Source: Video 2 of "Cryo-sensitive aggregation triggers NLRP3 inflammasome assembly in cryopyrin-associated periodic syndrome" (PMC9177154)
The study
The authors express disease-associated mutants of NLRP3, an inflammasome protein, in human cell lines and test what controls inflammasome assembly and IL-1β release. The mutant here, L353P, is associated with familial cold autoinflammatory syndrome.

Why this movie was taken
It tests a caspase-1 inhibitor, VX-765, on calcium in cells expressing the mutant. The cells are THP-1 human monocytic cells differentiated into macrophages with PMA, carrying NLRP3-L353P under a doxycycline (DOX)-inducible promoter. They were loaded with Fluo-8 (green, brighter when intracellular calcium rises). Four panels: DMSO (top left), VX765 (top right), DMSO+DOX (bottom left), VX765+DOX (bottom right). DMSO is presumably the vehicle control. VX-765 (20 µM) was given 30 min before DOX (30 ng/mL). Confocal imaging at 37°C, one image every 5 min from 3 h to 6 h after DOX. No clock or scale bar is visible in the frames supplied; the file has more frames than this interval implies, so some are probably repeated or interpolated.

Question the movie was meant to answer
Does the Fluo-8 signal change over time in each of the four conditions, and do the conditions differ?

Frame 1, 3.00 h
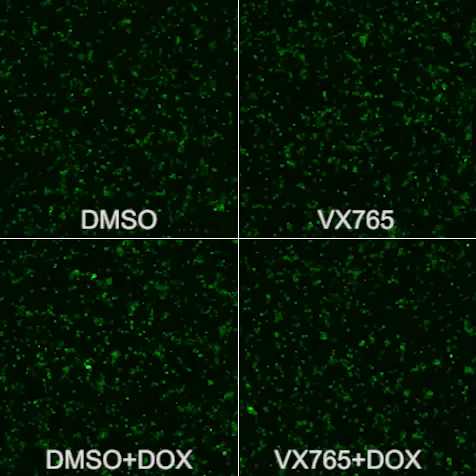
These THP-1 macrophages are still holding their cytosolic calcium low three hours after doxycycline: in all four conditions most cells give only dim Fluo-8 signal, as expected when pumps keep calcium out of the cytosol against a steep gradient. NLRP3 normally waits for a trigger, often potassium efflux, before it nucleates ASC into a speck that activates caspase-1. Caspase-1 then matures IL-1β and cleaves gasdermin D, whose fragments form plasma-membrane pores through which IL-1β leaves and calcium can enter. The L353P mutant is known to assemble with little or no trigger, so making the protein may be enough to start this chain.

VX-765 asks on which side of caspase-1 any calcium rise lies. If calcium enters through gasdermin pores, the inhibitor should prevent or delay it; if calcium rises upstream and helps drive assembly, the rise should survive.

A few isolated cells already shine much brighter in DMSO+DOX, and at least one does in VX765+DOX. They could be early responders, but spontaneous calcium transients, uneven dye loading or unrelated dying cells would look the same in one frame. The two uninduced populations look similar to the induced ones, so mutant expression has not yet produced a population-wide calcium change.

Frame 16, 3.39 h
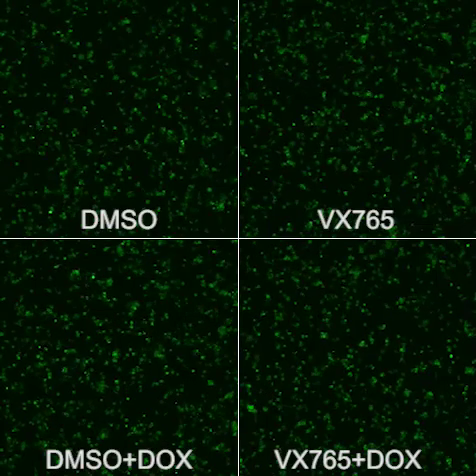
The induced macrophages have still not mounted a shared calcium response: nearly all cells in the four conditions keep the same low Fluo-8 signal, perhaps slightly weaker, as dye leakage or bleaching would produce. Any L353P made so far has not overwhelmed calcium handling across the population.

The few bright cells do behave differently. In DMSO+DOX, one stays bright briefly, shrinks to a smaller spot, then drops out within about 10 to 15 minutes, while another dwindles to a compact point that persists. Such fading makes simple uneven dye loading a poor explanation for these two. Pumps may have cleared a calcium transient, but the shrinking fits better with dying cells that condense and lose dye; Fluo-8 is small enough to escape through gasdermin pores or a ruptured membrane.

Mutant expression is not required for such a change, however. In VX765 alone, a cell brightens from 3.0 h, peaks between about 3.2 and 3.3 h and is fading again by 3.36 h. Without induction and with caspase-1 inhibited, this is better read as a spontaneous calcium rise or unrelated death.

The bright cell in VX765+DOX stays lit, a little weaker by 3.39 h. Blocked caspase-1 might help it retain dye, but one cell cannot show that.

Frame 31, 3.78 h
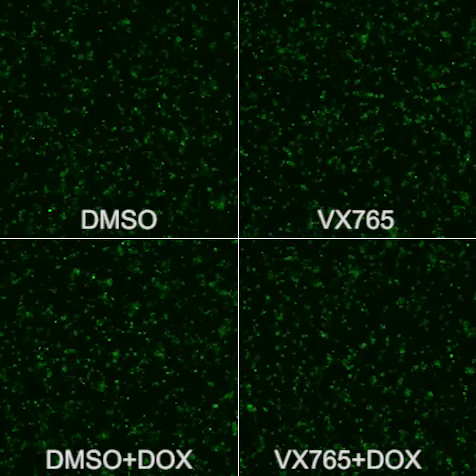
The induced macrophages remain in a lag almost 50 minutes into recording: neither DOX population shows a shared Fluo-8 rise, so VX-765 has no L353P-driven calcium response to block yet. The cells may still be accumulating mutant NLRP3, or specks may already have formed in some of them without disturbing cytosolic calcium; Fluo-8 cannot separate these.

The diffuse signal instead sinks slightly in all four populations. Because uninduced cells dim too, mutant activity is not needed to explain it; the likely cause is bleaching or gradual dye loss, including export by anion transporters. Any later rise must therefore be judged against this falling baseline.

Isolated bright cells also look less specific to the mutant, since one uninduced DMSO cell stays bright throughout. In DMSO+DOX, the compact spot persists, perhaps a condensed cell still holding dye, and another cell brightens near the end. Its fate will help separate a transient from lasting calcium entry. The bright VX765+DOX cell is still lit but loses about a quarter of its signal, faster than the population dims. It may be bringing its calcium down or slowly losing dye; it does not empty abruptly as the first DMSO+DOX cell did.

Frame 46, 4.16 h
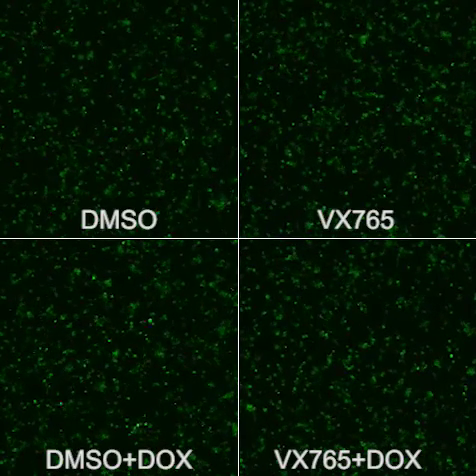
The induced macrophages without inhibitor are beginning to respond one cell at a time, while the population as a whole stays quiet. In DMSO+DOX, the cell that had just brightened is dim within about five minutes. Another flares near 3.9 h and is gone by the next image, and at least one new cell lights up at 4.16 h. A small group of bright points also builds up and lasts, either neighbouring cells or one cell breaking up.

Such scattered timing would suit inflammasome assembly, which in other work is close to all-or-none in each cell. Each flare could be calcium entering through gasdermin pores, ended by dye loss or lysis; a transient cleared by pumps would look the same at this sampling.

VX765+DOX shows no comparable run of new flares, and its bright cell persists. This hints at caspase-1 dependence, but events are few. The bright uninduced DMSO cell has faded, so isolated changes still occur without mutant induction. The diffuse signal keeps sinking in all four conditions.

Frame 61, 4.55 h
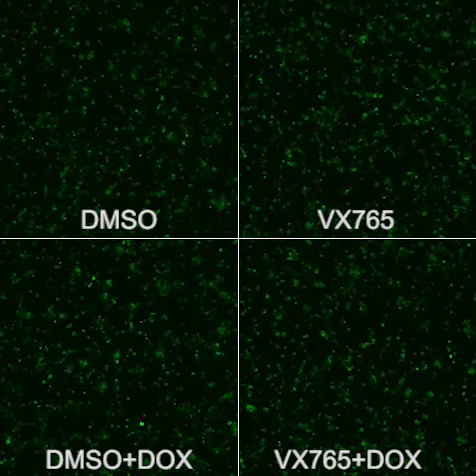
The induced, uninhibited macrophages are now flaring in succession. L353P still acts cell by cell here rather than raising calcium across the population. In DMSO+DOX, the cell that lit at 4.16 h dims by the next image. Another flares briefly near 4.24 h, and two more brighten around 4.29 h, one staying lit to about 4.42 h and leaving only dim, diffuse signal. That longer flare suggests calcium entry outpacing pumps for several minutes, then membrane repair, recovery or dye loss; Fluo-8 alone cannot say which.

The lasting group of points contracts to a compact body, fades by 4.50 h, and a bright cell appears at almost the same spot at 4.55 h. This may be a neighbour responding, perhaps to contents released by a dying cell, or the same cell re-brightening.

VX765+DOX and both uninduced populations show no similar sequence. That strengthens the case that flares need both mutant expression and active caspase-1, fitting gasdermin pores, though the numbers remain small.

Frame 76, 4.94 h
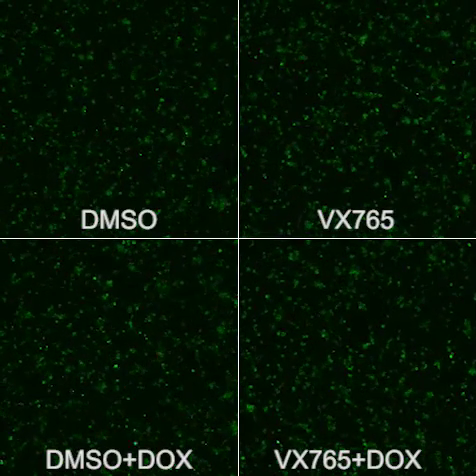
The induced macrophages without inhibitor flare more often now, still without a population-wide rise. In DMSO+DOX, the cell bright at 4.55 h gives way by the next image to fainter points nearby, while two others flare near the field edge at about 4.6 h. Another lights near 4.68 h. At 4.86 h about seven signals across the field stand above baseline together, the strongest far from the rest, and nearly all have dropped by 4.94 h.

Mid-field, a small group builds from about 4.60 h to several bright points by 4.86 h, then falls back to one compact round body that has stayed lit since 4.68 h. Neighbours may be responding in turn, perhaps to ATP or other contents from a dying cell, or one cell may be fragmenting. The lasting body shows that not every response is over within minutes; it is probably a rounded cell with calcium held high and its dye still inside.

VX-765 no longer looks like a complete block: one VX765+DOX cell flares near 4.68 h and by the next image is back to its former diffuse signal, so it kept its dye. A small point also brightens over this interval and persists. Incomplete caspase-1 inhibition, another caspase cleaving gasdermin D, or a spontaneous transient could explain these. Flares remain rarer there, and neither uninduced population shows clear new ones, so caspase-1 probably promotes most flares, though the counts are low.

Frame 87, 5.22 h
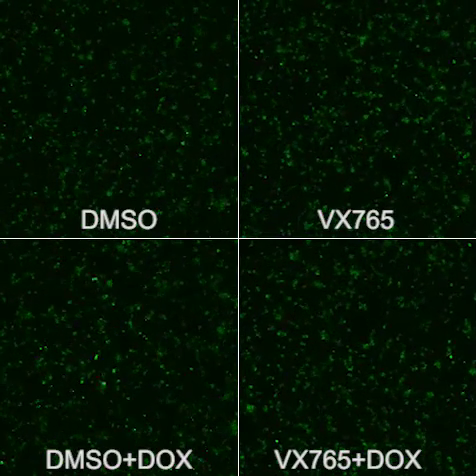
The induced, uninhibited macrophages keep flaring in a scattered way, several cells in some images and almost none in others, and most still hold calcium low. In DMSO+DOX, three well-separated cells light up at 4.99 h and all are dim by 5.07 h. After a quieter image, at least five brighten at 5.17 h; most dim by 5.22 h as about three others light. Flares are commoner than an hour ago, so accumulating L353P may be bringing more cells to the assembly threshold, each at its own time. Since about 4.1 h the number per image has varied no more than independent, random events would, so these groupings need no signal passing between cells.

One 4.99 h flare sits over a dim cell that looks much the same afterward, which favours a brief calcium rise that is cleared or repaired. The other two leave their sites dimmer than before, as expected if those cells lost dye.

Mid-field, the compact body lit since 4.68 h weakens at 5.17 to 5.22 h but does not go out, and it has shifted slightly. It is probably a loosened, rounded cell that still holds dye and high calcium, while separate cells near it flare.

VX765+DOX keeps its few persistent bright points but shows no comparable flares, nor do the uninduced cells. This strengthens the case that caspase-1 promotes most flares, without proving gasdermin pores.

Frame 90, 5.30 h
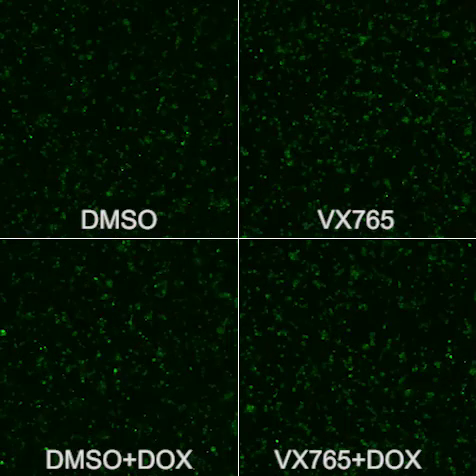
The induced, uninhibited macrophages continue to switch in and out of high calcium one by one. In DMSO+DOX, all three cells that were bright at 5.22 h have dimmed by 5.30 h. One leaves a smaller point and the two mid-field cells leave only faint signal, so these flares probably last minutes. The residual signal argues against complete dye loss at once, although out-of-focus neighbours could contribute. Pumping and membrane repair, or partial dye escape, could each end the flare.

Two cells now stand out instead. One lies at the field margin. The other is the compact mid-field body that has been lit since 4.68 h, and it looks brighter again than at 5.22 h. A response held for more than half an hour means calcium there stays high, or dye is trapped in a condensed cell, while its neighbours fire and fade. The fewer flares in this image are within the random variation seen so far, so they do not show that the response is ending.

VX765+DOX keeps its persistent bright points without a clear new flare, and the uninduced cells show only slight point-to-point changes. All four fields lose a little background together here, which comes from the video encoding and not from the cells. The difference between conditions holds, but this interval adds few events.

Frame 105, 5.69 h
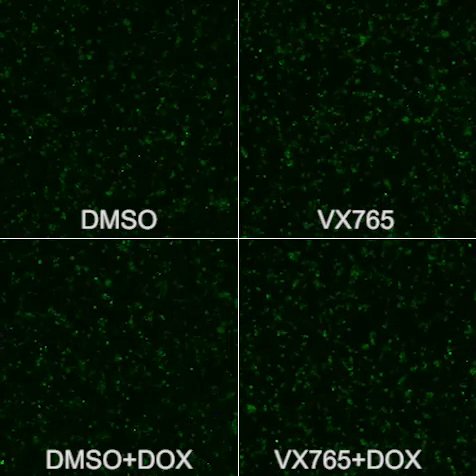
The induced, uninhibited macrophages keep flaring at about the same rate, a few per image. In DMSO+DOX, the bright cell at the field margin dims by 5.38 h. Others light for a single image near 5.38, 5.48 and 5.56 h in scattered places, and at 5.64 h at least three clear signals and several weaker ones appear together; nearly all are gone by 5.69 h. One of these is streaked, so it may be a loosened cell moving during the scan rather than a calcium flare.

The compact mid-field body stays bright until 5.48 h, weakens by 5.56 h and is no longer distinct by 5.64 h. It had been lit for over 50 minutes, far longer than the usual flare. Calcium entry probably outlasted the pumps in that cell. Its loss without a remnant fits dye escaping at last through pores or a ruptured membrane, or the loosened cell floating off; recovery to a low calcium level is still possible.

VX765+DOX keeps its persistent points, one of which shifts slightly, without a clear new flare, and the uninduced populations stay quiet. Caspase-1 dependence therefore remains the better reading, but no condition shows a population-wide rise, and the diffuse baseline is slightly lower.

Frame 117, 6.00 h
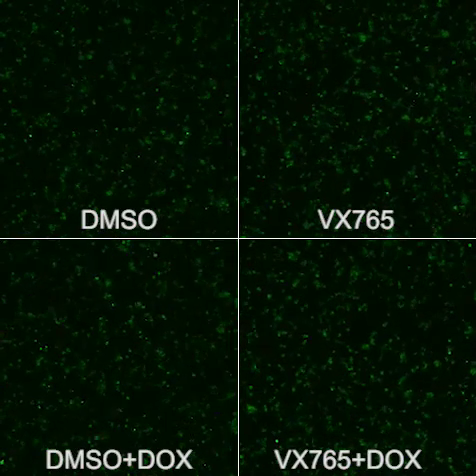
The induced, uninhibited macrophages go on flaring to the end of the recording. In DMSO+DOX, about seven well-separated cells brighten together at 5.79 h and are dim by 5.84 h. Another lights at 5.95 h, and by 6.00 h its place is dimmer than before the flare, as if dye had escaped. No strong flare remains in the last image. The shared timing at 5.79 h is no more than chance would give at this flare rate, so a signal between cells is not needed. Loosened, dye-filled cells drifting through focus could also explain some single-image points.

VX765+DOX keeps its persistent bright point without a comparable burst, and the uninduced cells stay quiet. Over three hours, roughly eighty brief flares at about sixty places appear with mutant induction and uninhibited caspase-1, against none in DMSO alone and only a few in each VX-765 condition, on a falling baseline with no population-wide rise. Their rate climbs until about 4.8 h and then levels off, as expected if the mutant first accumulates and then keeps recruiting a minority of cells.

That places most of these flares downstream of caspase-1, probably calcium entry through gasdermin D pores, although Fluo-8 shows neither pores nor specks. An earlier calcium signal too small or brief for this sampling is not excluded.

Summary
Mutant NLRP3 is expected to nucleate ASC and activate caspase-1, which matures IL-1β and cleaves gasdermin D. The resulting pores could admit calcium faster than the pumps remove it; in macrophages with light-activated gasdermin D, calcium flares precede a whole-cell rise and lysis, and in HeLa cells they vanish without external calcium (PMC8748731). From 3.00 to 3.78 h no condition showed a shared calcium rise; a few bright cells appeared, including uninduced ones. From about 3.9 h the induced, uninhibited cells flared singly, most for one or two images. Their rate rose until about 4.8 h and then held at roughly three per image, with up to seven at 4.86 and 5.79 h. One mid-field body stayed lit from 4.68 to about 5.56 h. Most cells never flared. VX-765 with doxycycline left mainly persistent points and one clear brief flare near 4.68 h. The diffuse signal sank in all four populations, probably through bleaching or dye loss. The flares may therefore be all-or-none inflammasome responses in a minority of cells, usually ended by dye escape and sometimes by pumping or repair.

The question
The movie answers it partly. Fluo-8 changes in every condition, but mostly as a slow decline, to about 45% of the starting signal in DMSO+DOX, 54% in DMSO and 64% in both VX-765 conditions. Brief flares separate the conditions: about 78 at some 59 places in DMSO+DOX, none in DMSO, two in VX765 and four in VX765+DOX. This supports mutant expression raising the flare rate and caspase-1 being needed for most of it. Two limits apply. In the companion movie, uninduced cells in calcium-containing medium also flared, at about 20 places against 55 with doxycycline, so the mutant raises the rate but is not strictly required. Many flares here also appeared where no resting cell was distinct, so drifting, dye-filled cells may account for some. There is one field per condition, 5 min sampling misses short transients, and gasdermin pores remain an inference.

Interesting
First, several distant cells brightened in the same image at 4.86, 5.17 and 5.79 h, yet the counts per image after about 4.1 h vary no more than independent events would. That argues for each cell crossing its own assembly threshold, not a shared signal such as ATP. Confidence is moderate; weak or local coupling could be missed. Test with faster imaging and apyrase or P2X7 blockade.

Second, where a flare sat on a visible resting cell, about 60% of those places lost more than two fifths of their signal within about 25 minutes, against about a fifth of comparable non-flaring cells. Dye loss, and so probably lysis or detachment, is the usual end. About a quarter kept nearly all their signal, as at 4.99 h. Those cells may have repaired their membranes, as ESCRT-III allows in other pyroptosis studies (PMC9592600). Flares in uninduced companion cells ended much the same way, so the ending is not unique to the mutant. Test with a genetically encoded calcium sensor, propidium iodide and ESCRT-III knockdown.

Third, the diffuse signal falls more in both DMSO fields than in both VX-765 fields, with or without doxycycline. Most of that difference therefore cannot be silent dye leakage caused by the mutant; unequal loading or position, or an effect of VX-765 on dye retention, would explain it better. Confidence in the cause is low with one field each. Test with replicate fields and a calcium-insensitive dye.

